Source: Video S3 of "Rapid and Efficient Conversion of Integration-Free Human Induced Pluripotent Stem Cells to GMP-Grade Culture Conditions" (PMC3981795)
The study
The authors reprogram human skin fibroblasts with daily transfections of modified mRNAs (OCT3/4, SOX2, KLF4, c-MYC, LIN28), move the resulting lines (RiPSCs) to xeno-free, GMP-compatible medium and substrate, and test their pluripotency and differentiation.

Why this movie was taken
It is part of the re-testing of differentiation potential in GMP-transitioned lines. It shows line RiPSC.HUF58, from dermal fibroblasts of a 60-year-old man (46 XY, chromosome 2 pericentric inversion). Cells were dissociated, cultured in suspension and put through a cardiomyocyte protocol (BMP4, Activin-A, then the small molecule IWR-1, in StemPro34 medium) while forming embryoid bodies (EBs). Single greyscale field that looks like transmitted light, with no fluorescent marker mentioned; the imaging method is not stated. The rounded dark aggregates are taken to be the EBs. The red clock at top right runs from 00:00:00 to 00:00:21, read as seconds. No scale bar; day of differentiation not stated.

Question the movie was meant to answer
After this protocol, what do the aggregates do over the clip, and do they show any functional sign of the intended cell type?

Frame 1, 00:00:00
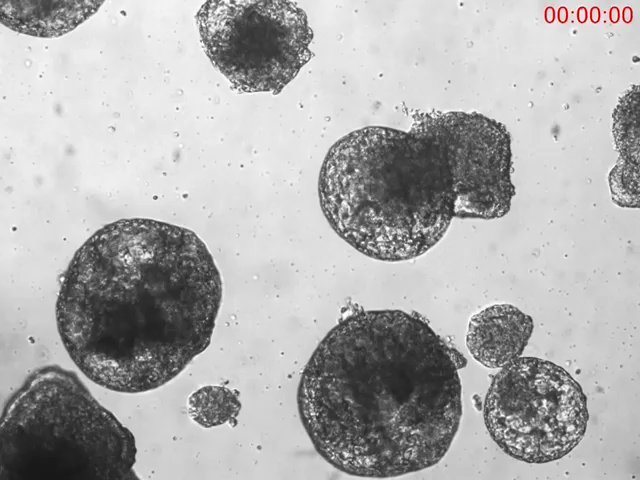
These embryoid bodies are suspended clusters of differentiating human iPSCs, held together by cadherin adhesion, and the movie asks whether any now contain working heart muscle. In other human pluripotent cultures, BMP4 and Activin-A push cells toward mesoderm, and IWR-1 then blocks Wnt signalling by stabilising Axin, which favours cardiac progenitors. Cardiomyocytes that mature from these assemble sarcomeres and fire spontaneously: membrane depolarisation admits calcium, the sarcoplasmic reticulum releases more, and myosin pulls on actin until calcium is pumped away. Gap junctions spread each impulse, so a coupled patch should shorten together, rhythmically, within seconds, and drag neighbouring non-muscle tissue with it.

At this moment the bodies are compact and probably largely viable, but diverse. Several have a smooth, continuous rim, suggesting an epithelium-like outer layer, while others are ragged and shed a few rounded, possibly dying cells. Dense centres block the light because tissue there is thick, perhaps with some core death; the paler, mottled regions may be looser tissue or fluid-filled cavities. Two joined bodies appear to be fusing through shared adhesion. This variety implies mixed lineages, and neither density nor shape identifies cardiomyocytes. A single frame cannot show contraction, so cardiac function remains untested.

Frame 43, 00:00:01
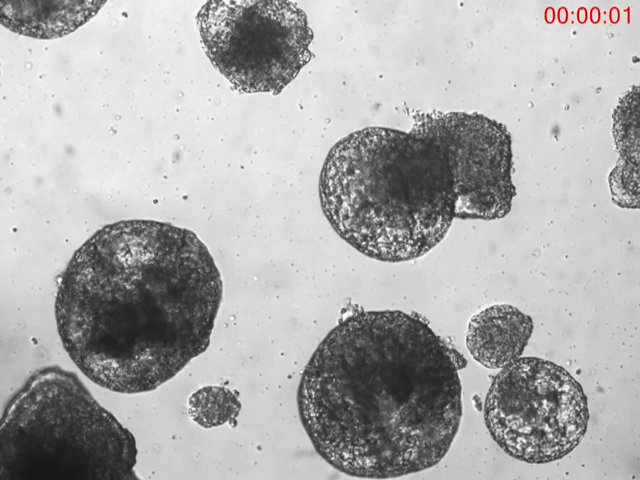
The smooth lobe of the fused pair contracts and largely recoils, the first sign that this embryoid body contains working muscle. It holds still for about 0.8 seconds, then its mottled tissue rearranges within a single step, the junction bulges and the squarer partner is pushed outward by roughly 1.5% of the lobe's diameter. The shape is held for about 0.4 seconds and most of it is regained by the end. The partner moves as one stiff block, so the strain lies in the lobe and the partner is probably carried passively.

The ragged, dark-cored body also shifts inside during the first quarter second, with its core sliding away from one rim and back. The large rounded body only begins to deform at the very end. The tiny cluster and loose particles stay almost still, so stage movement can't explain these local pulls.

Probably, a coupled cardiomyocyte patch fires, released calcium lets myosin pull on actin, and passive tissue springs back. Repeats would separate beating from a single rock of a floating body.

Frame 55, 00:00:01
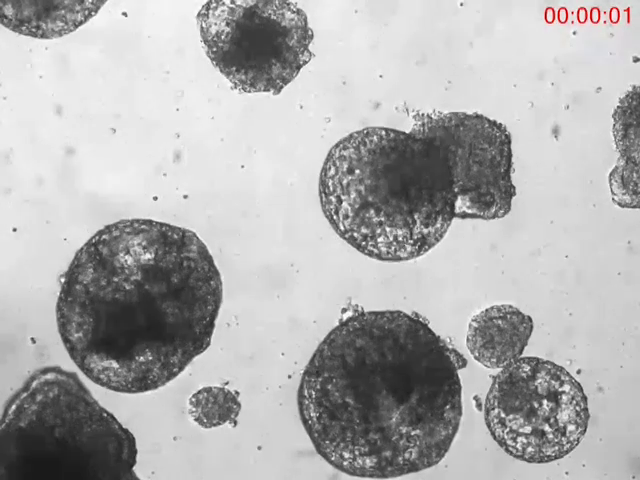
The large rounded body finishes a quick contraction and recoils, so a second embryoid body probably contains working muscle. At the start of this interval its far flank bulges outward while the side facing the tiny cluster draws in, and the dense core and pale upper patch slide relative to each other by about 1% of the body's width. Within about a third of a second, the outline and interior are nearly back where they were. Both rims and the interior move differently, which a simple shift of the whole body couldn't produce, and the fast return argues against slow rolling.

Probably, a coupled cardiomyocyte patch has shortened and is now relaxing as calcium is pumped back into the sarcoplasmic reticulum and myosin lets go of actin.

The fused pair holds its relaxed shape after its own pull, with only slight settling left, and the tiny cluster stays still. The two bodies fired about half a second apart, which fits separate pacemakers in unconnected tissues.

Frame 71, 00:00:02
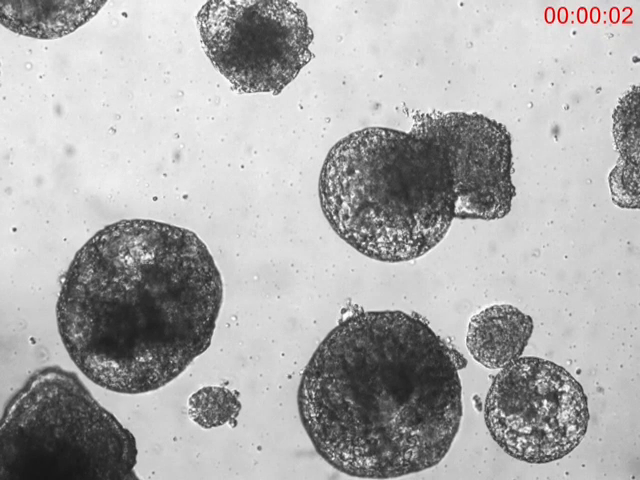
No embryoid body starts a contraction over this half second, so the tissue is mechanically quiet. The large rounded body and the smooth lobe of the fused pair stay in the shapes they recoiled to, and the ragged, dark-cored body holds its outline. The crisper internal texture comes from image compression, not from cells rearranging.

This quiet gives a resting shape against which the earlier pulls stand out: both the lobe and the large body left it abruptly and came back to it, as elastic tissue around a contracting patch would. Any cardiomyocytes are probably in diastole, with calcium returned to the sarcoplasmic reticulum, troponin and tropomyosin keeping myosin off actin, and pacemaker cells depolarising slowly toward threshold.

One pull per body doesn't make a rhythm, so a repeat at the same sites is still needed.

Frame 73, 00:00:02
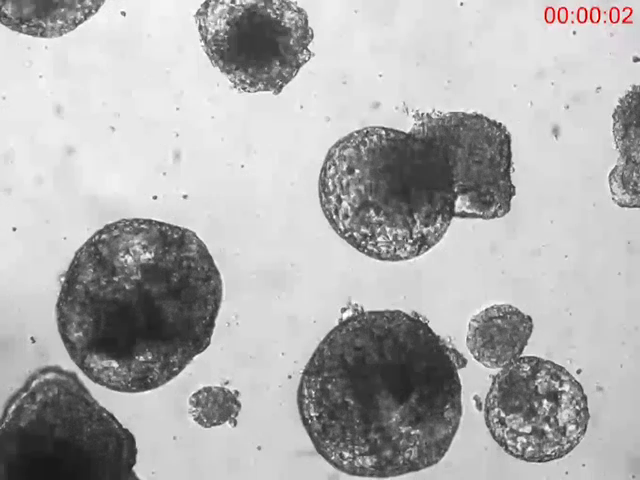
The ragged, dark-cored body abruptly contracts again: its dense core slides away from one rim while the opposite shoulder bulges outward, a distortion of about 1% of its width between one moment and the next. This comes a little over two seconds after its first pull and repeats that pattern, which fits a patch of cardiomyocytes with its own pacemaker. A second body, cut off by the edge of the field, draws its visible rim inward at the same moment. These two bodies don't visibly touch, so the shared timing may be chance.

A very slight shift common to the whole field is also present, but it is much smaller than these local distortions and can't produce them. The darker, blockier cores and vanished fine particles come from compression. The large rounded body, the fused pair and the touching small bodies keep their shapes, so their muscle, if present, is probably between impulses.

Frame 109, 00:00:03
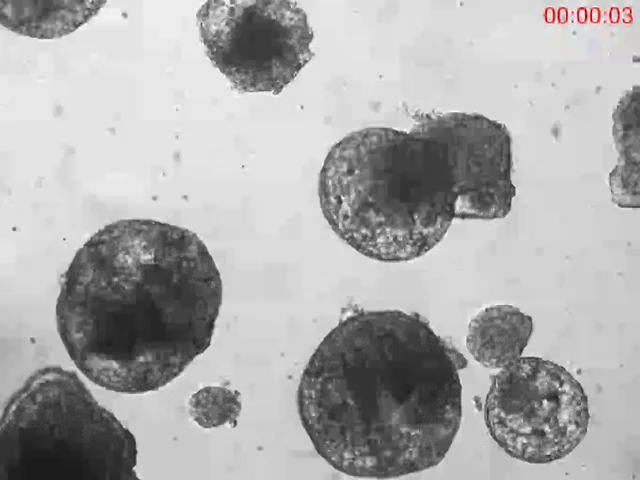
Three embryoid bodies complete brief contractions here, while the rest stay quiet. The ragged, dark-cored body and the body cut off by the field edge hold their shortened shapes and recoil within about 0.3 seconds. Half a second later the big dark body beside the mottled one makes its own pull: one flank draws inward, the interior shears toward the opposite shoulder, and the whole shape springs back in about a quarter second. Each body deforms while neighbours and loose particles stay put, so neither the dish nor the medium is moving them.

Probably, separate coupled patches of cardiomyocytes are firing in turn. In each, released calcium binds troponin and lets myosin pull, and pumping calcium back into the sarcoplasmic reticulum ends the pull. Their different timing fits unconnected tissues with independent pacemakers.

The large rounded body and the fused pair keep their rims and spacing, resting after their earlier pulls. The final smearing of the interiors is compression, not loss of tissue structure.

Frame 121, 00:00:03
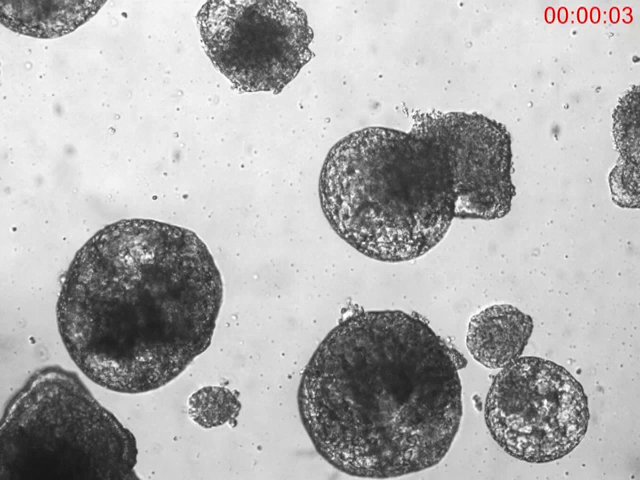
The embryoid bodies stay mechanically quiet, and no rim or internal patch shortens and relaxes. The large rounded body, the fused pair and the tiny cluster all keep their outlines and spacing while image compression clears, so the returning texture is not cells rearranging.

The sharper view helps with tissue organisation. The squarer lobe of the fused pair has a beaded edge of individual rounded cells, whereas its partner keeps a continuous rim, probably a more cohesive outer layer. The body at the lower left has a paler band beneath its rim, perhaps a surface epithelium over denser tissue. These differences fit mixed differentiation but don't identify heart muscle.

The bodies that have already twitched are probably all in diastole at once, each waiting for its own pacemaker cells to reach threshold. A pause of less than half a second is ordinary for such slow rhythms and says nothing against beating.

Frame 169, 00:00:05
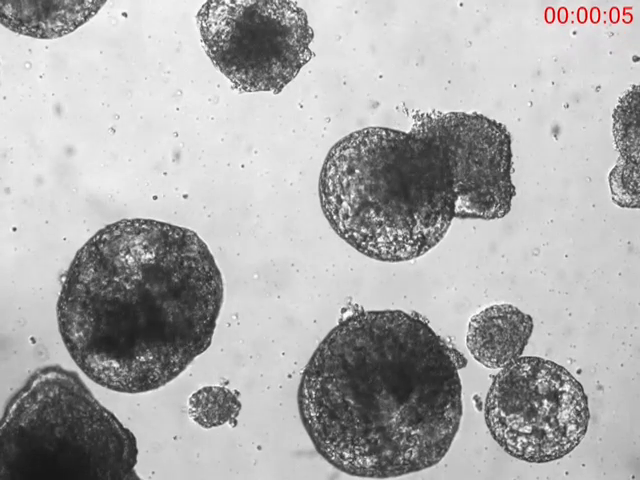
The ragged, dark-cored body twitches a third time and the large rounded body a second time, so pulls now repeat at the same sites. The ragged body's core slides away from its rim at about 4.6 seconds, more faintly than before, keeping its spacing of a little over two seconds. At about 5.2 seconds the large body's far flank bulges, the opposite flank draws in and its core and pale patch slide past each other, the same distortion as nearly four seconds earlier; it springs back within about a third of a second.

This repeatability fits fixed patches of coupled cardiomyocytes, each paced from within, better than rocking in the medium. Probably, pacemaker cells in each body reach threshold at their own rate and gap junctions spread the impulse through that patch only.

The fused pair and the mottled body rest throughout, and the tiny cluster stays still. The brief loss of internal detail is compression.

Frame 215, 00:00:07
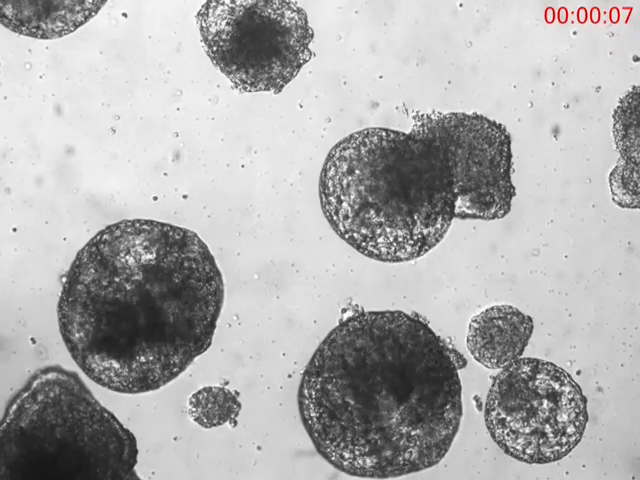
The mottled embryoid body contracts in the last quarter second, adding another body with a functional sign of heart muscle. After holding its shape for most of the interval, its free flank abruptly draws inward by about 1% of its width and the pale patches inside crowd together, and the small body attached to it is tugged along. The big dark body beside it and a loose particle just outside the flank stay put, so stage movement is a poor explanation. The sharp frames after a moment of compression still show the shortened shape.

Such speed and locality fit a coupled patch of cardiomyocytes firing together. Probably, calcium entering and released from the sarcoplasmic reticulum binds troponin, freeing actin for myosin, and the patch drags the looser tissue around it. Growth or cell crawling would be far too slow.

The ragged, dark-cored body makes its next pull at nearly the same time, and the body at the field edge twitches about a second earlier. The mottled body's relaxation hasn't been seen yet.

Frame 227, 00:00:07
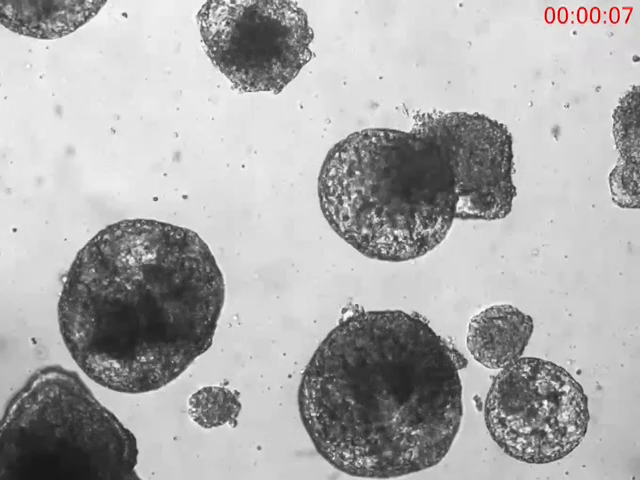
The smooth lobe of the fused pair begins its second contraction just as this fraction of a second ends, about 6.7 seconds after the first. Its top flattens and dips, the junction bulges and the squarer partner is pushed outward almost as a unit. Tissue in the lobe shortens on one axis while, being nearly incompressible, it widens on another. Compression alters the speckling, but the displaced rims don't depend on it.

The mottled body is already relaxing: its free flank has moved back about halfway, which fits calcium returning to the sarcoplasmic reticulum and myosin letting go of actin.

The large rounded body also twitches, with both flanks and the core distorting as before, only about two seconds after its last pull rather than nearly four. The big dark body beside the mottled one pulls at the same moment. An early beat like this probably means that the pacemaker in the large body is irregular, or that some of its impulses fail to reach the contractile patch.

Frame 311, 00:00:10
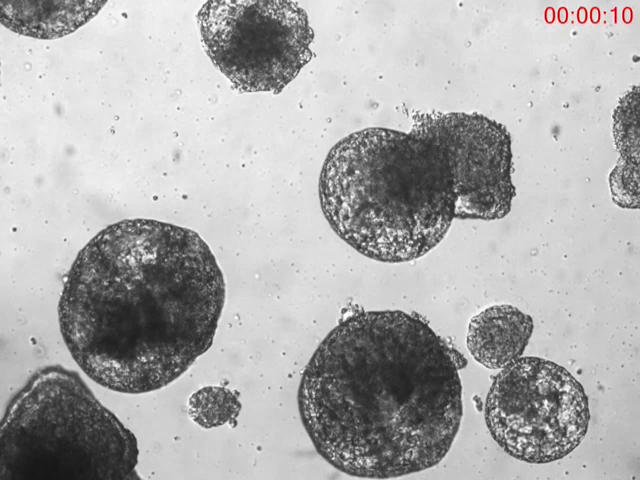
The smooth lobe of the fused pair reaches the peak of its second beat and relaxes. It first pushes the squarer partner outward by about 2% of the lobe's diameter and holds it there for roughly 0.2 seconds; then the partner and junction come back, mostly within about 0.3 seconds, and settle over the next second. Sharp frames show both the contracted and relaxed states, so compression isn't the cause.

A quick pull, recoil and long rest are what a coupled cardiomyocyte patch would produce. Probably, the sarcoplasmic reticulum takes calcium back up, troponin and tropomyosin block myosin from actin again, and the stretched passive tissue springs back. The partner is probably only carried along, since it moves nearly as a rigid block.

The mottled body finishes its slower relaxation over more than a second, completing its beat. Around nine seconds the body at the field edge, the ragged dark-cored body and the big dark body each twitch once, a fraction of a second apart. The large rounded body rests.

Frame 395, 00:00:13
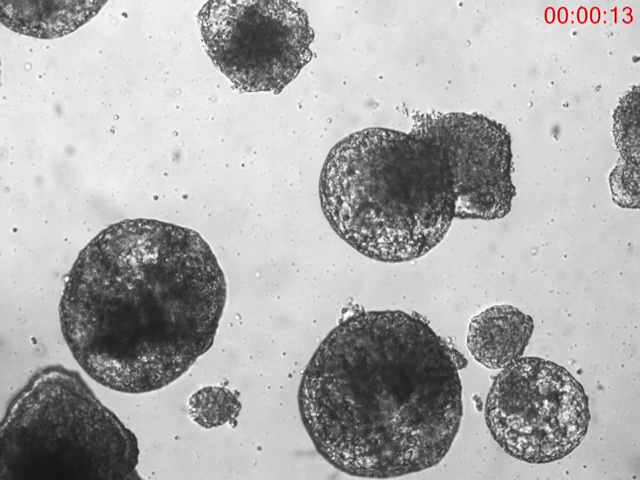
The large rounded body and the mottled body both contract at about 11 seconds, within a tenth of a second of each other, so several embryoid bodies keep beating while the fused pair rests. In the large body one flank bulges, the opposite flank draws in and the core slides. In the mottled body the free flank draws in, the pale patches crowd and the attached small body is tugged again, repeating its pull four seconds earlier. Both recoil within a second or so. Compression does not obscure either shortened state.

The two bodies don't touch each other, and their earlier beats didn't coincide, so their near-synchrony is probably chance between independent pacemakers. The ragged dark-cored body, the big dark body and the body at the field edge follow with one twitch each.

The large body also ends slightly closer to the fused pair. Part of that creep comes as a step around the twitch, so its own contraction may help shift it, though the body at the lower left drifts the same way. The smooth lobe makes no pull, as expected if it fires about once in seven seconds.

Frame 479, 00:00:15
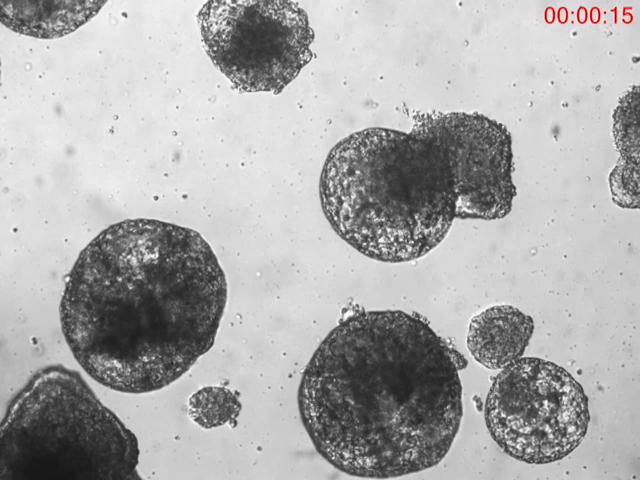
The smooth lobe of the fused pair beats a third time at about 14.2 seconds, 6.8 seconds after the second, so the pulls are now rhythmic. The dark arch of tissue in its lower half disappears, the speckles rearrange, the junction bulges and the squarer partner is pushed outward by about 2% of the lobe's diameter. Within about a second nearly all of this has reversed. Loose particles stay put and the deformed state is crisp, so neither drift nor compression explains it.

A passive roll would hardly return and repeat so precisely. Probably, a slow pacemaker in the lobe reaches threshold, gap junctions spread the impulse and a coupled cardiomyocyte patch drags its looser surroundings until calcium is pumped away.

Other bodies beat to their own timing. The ragged dark-cored body twitches just before the lobe, the body at the field edge just after, and the large rounded body and mottled body again at nearly 15 seconds, each about four seconds after its last pull. Cardiac identity still rests on movement alone, without markers or calcium recordings.

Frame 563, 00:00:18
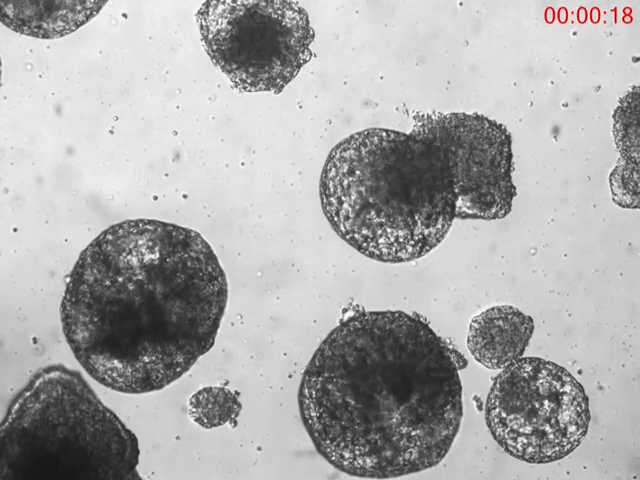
The fused pair's smooth lobe, the large rounded body and the mottled body all rest for most of three seconds, while three others twitch. The ragged, dark-cored body contracts at about 16 seconds and again near 18.5 seconds, keeping a cycle of roughly two and a half seconds. The big dark body beside the mottled one pulls along with the first of these, and the body at the field edge draws its rim in about a second later. Each distortion is small, local and reversed within about a quarter second.

The silence of the lobe fits a cycle of nearly seven seconds, and that of the large and mottled bodies fits cycles of about four. Probably, their cardiomyocytes are in diastole: calcium is back in the sarcoplasmic reticulum, troponin and tropomyosin keep myosin off actin, and pacemaker cells depolarise slowly toward threshold.

Differing cycle lengths in the same medium point to pacemakers within each body rather than a shared disturbance of the dish. The large body's briefly smoothed, darker core is compression.

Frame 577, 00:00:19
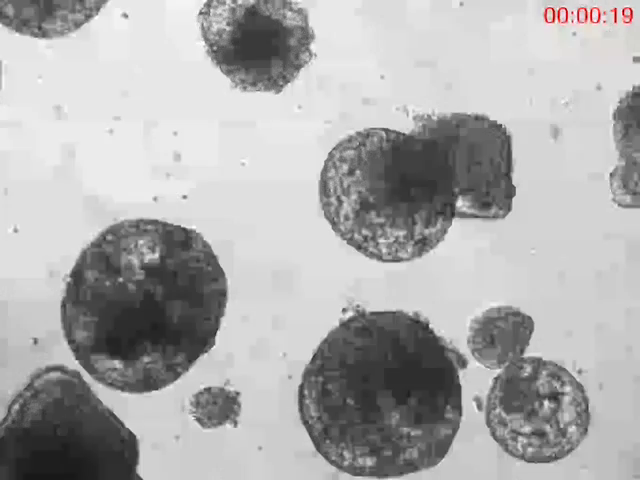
The large rounded body contracts again at about 18.7 seconds, nearly four seconds after its previous pull and with the same distortion. One flank bulges, the opposite flank draws in and the dense core shifts against the tissue around it, and the shape is mostly back by the end of this half second. The ragged, dark-cored body is meanwhile recoiling from its latest twitch. Probably, the large body's own pacemaker cells have reached threshold and fired a coupled cardiomyocyte patch, which relaxes as calcium is pumped back into the sarcoplasmic reticulum.

The fused pair's smooth lobe keeps its rim and its junction with the squarer partner, resting between slow beats.

The blocky, darkened core of the large body in the last moment is compression, not thickening tissue. The mottled body's pale patches also seem to merge then, yet its flank hasn't moved, so that change alone is not a contraction. Its earlier beats, seen in sharp frames with the flank drawn in, are not affected by this.

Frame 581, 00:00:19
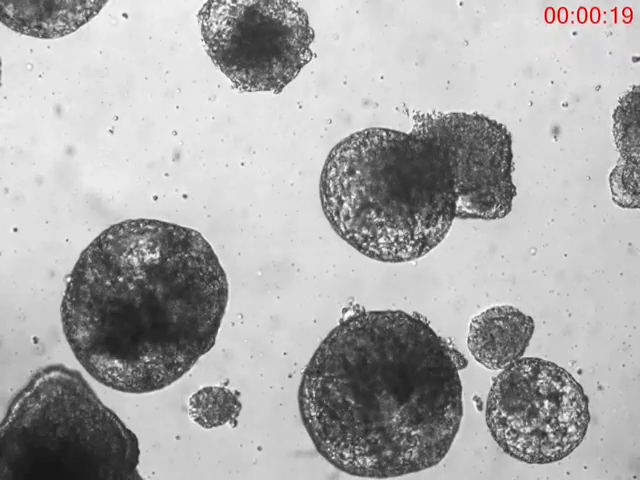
The mottled body starts a new contraction in this fraction of a second, about four seconds after its last. As compression clears, its upper rim and interior begin to move in the same direction as in its earlier beats. The free flank has barely moved yet, so this is only the first stage of shortening. Probably, calcium has just been released in a coupled cardiomyocyte patch, and myosin is beginning to drag the looser tissue around it.

The large rounded body, both lobes of the fused pair and the small cluster keep their rims and spacing. Their sharper interiors come from compression clearing, not from cells rearranging. The lobe's cardiomyocytes are probably still in diastole, with cytosolic calcium low and pacemaker cells below threshold.

The interval is too short to hold a full contraction and relaxation. The mottled body's fourth beat can be judged only once its flank draws in and recoils.

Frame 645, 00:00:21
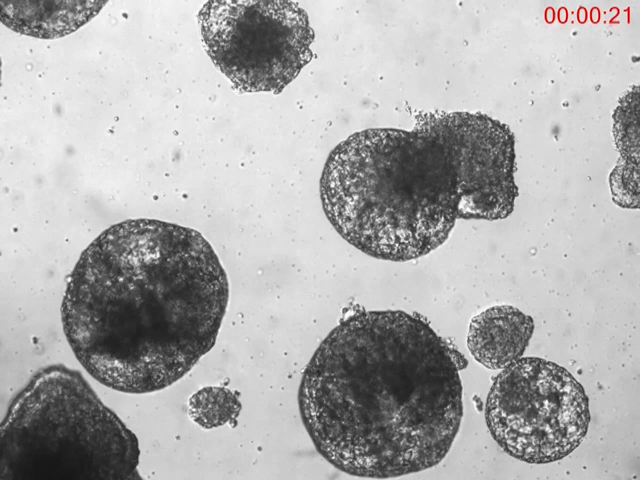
The smooth lobe of the fused pair contracts a fourth time, 6.9 seconds after the third, so this embryoid body very probably contains spontaneously beating heart muscle. It rests until just after 21 seconds, then changes abruptly: its dark arch of tissue fades, the speckles crowd and the lower rim lifts slightly. The junction bulges and the squarer partner shifts outward by about 2% of the lobe's diameter, probably pushed as nearly incompressible tissue shortens on one axis and widens on another. Neighbouring bodies and loose particles barely move, ruling out stage drift.

Earlier in the interval the mottled body completes its own fourth beat. Its free flank draws in by about 1% of its width, holds for roughly 0.2 seconds and recoils over most of a second. The big dark body beside it twitches at about 20.4 seconds, and the ragged dark-cored body is still in a longer pause than usual.

Probably, each body's pacemaker cells reach threshold separately, gap junctions spread the impulse within it, and released calcium lets myosin pull on actin. Markers or calcium recordings would be needed to confirm cardiomyocyte identity.

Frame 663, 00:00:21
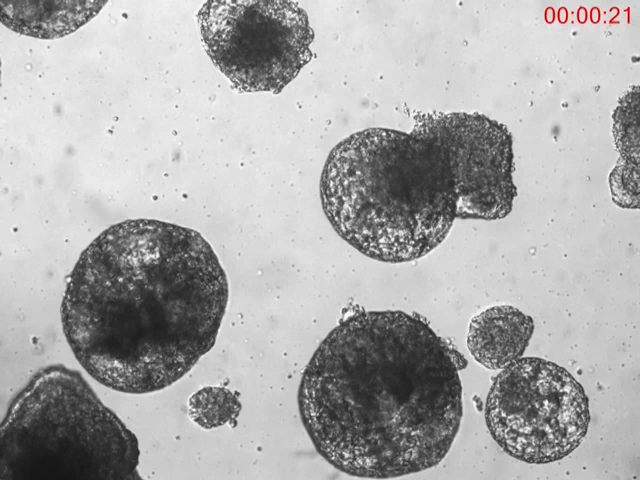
The smooth lobe of the fused pair now relaxes from its fourth beat, making spontaneously contracting heart muscle the best explanation. The junction draws back, the squarer partner returns inward, and the crowded speckles open into coarser mottling. About two thirds of the partner's displacement is regained in a third of a second, and the rest is still settling when the clip ends. Compression blurs the first moments, but the relaxing shape persists once the tissue is sharp again.

Probably, calcium is pumped back into the sarcoplasmic reticulum and out of the cells, troponin and tropomyosin block myosin from actin again, and the strained passive tissue springs back.

The ragged, dark-cored body also twitches and recoils, about three seconds after its last pull, while the large rounded and mottled bodies rest. The lobe's cycle of nearly seven seconds is therefore only the slowest of several, and beating is shared by much of the field. The tiny cluster never twitches. Cardiomyocyte identity still needs sarcomere markers or calcium recordings.

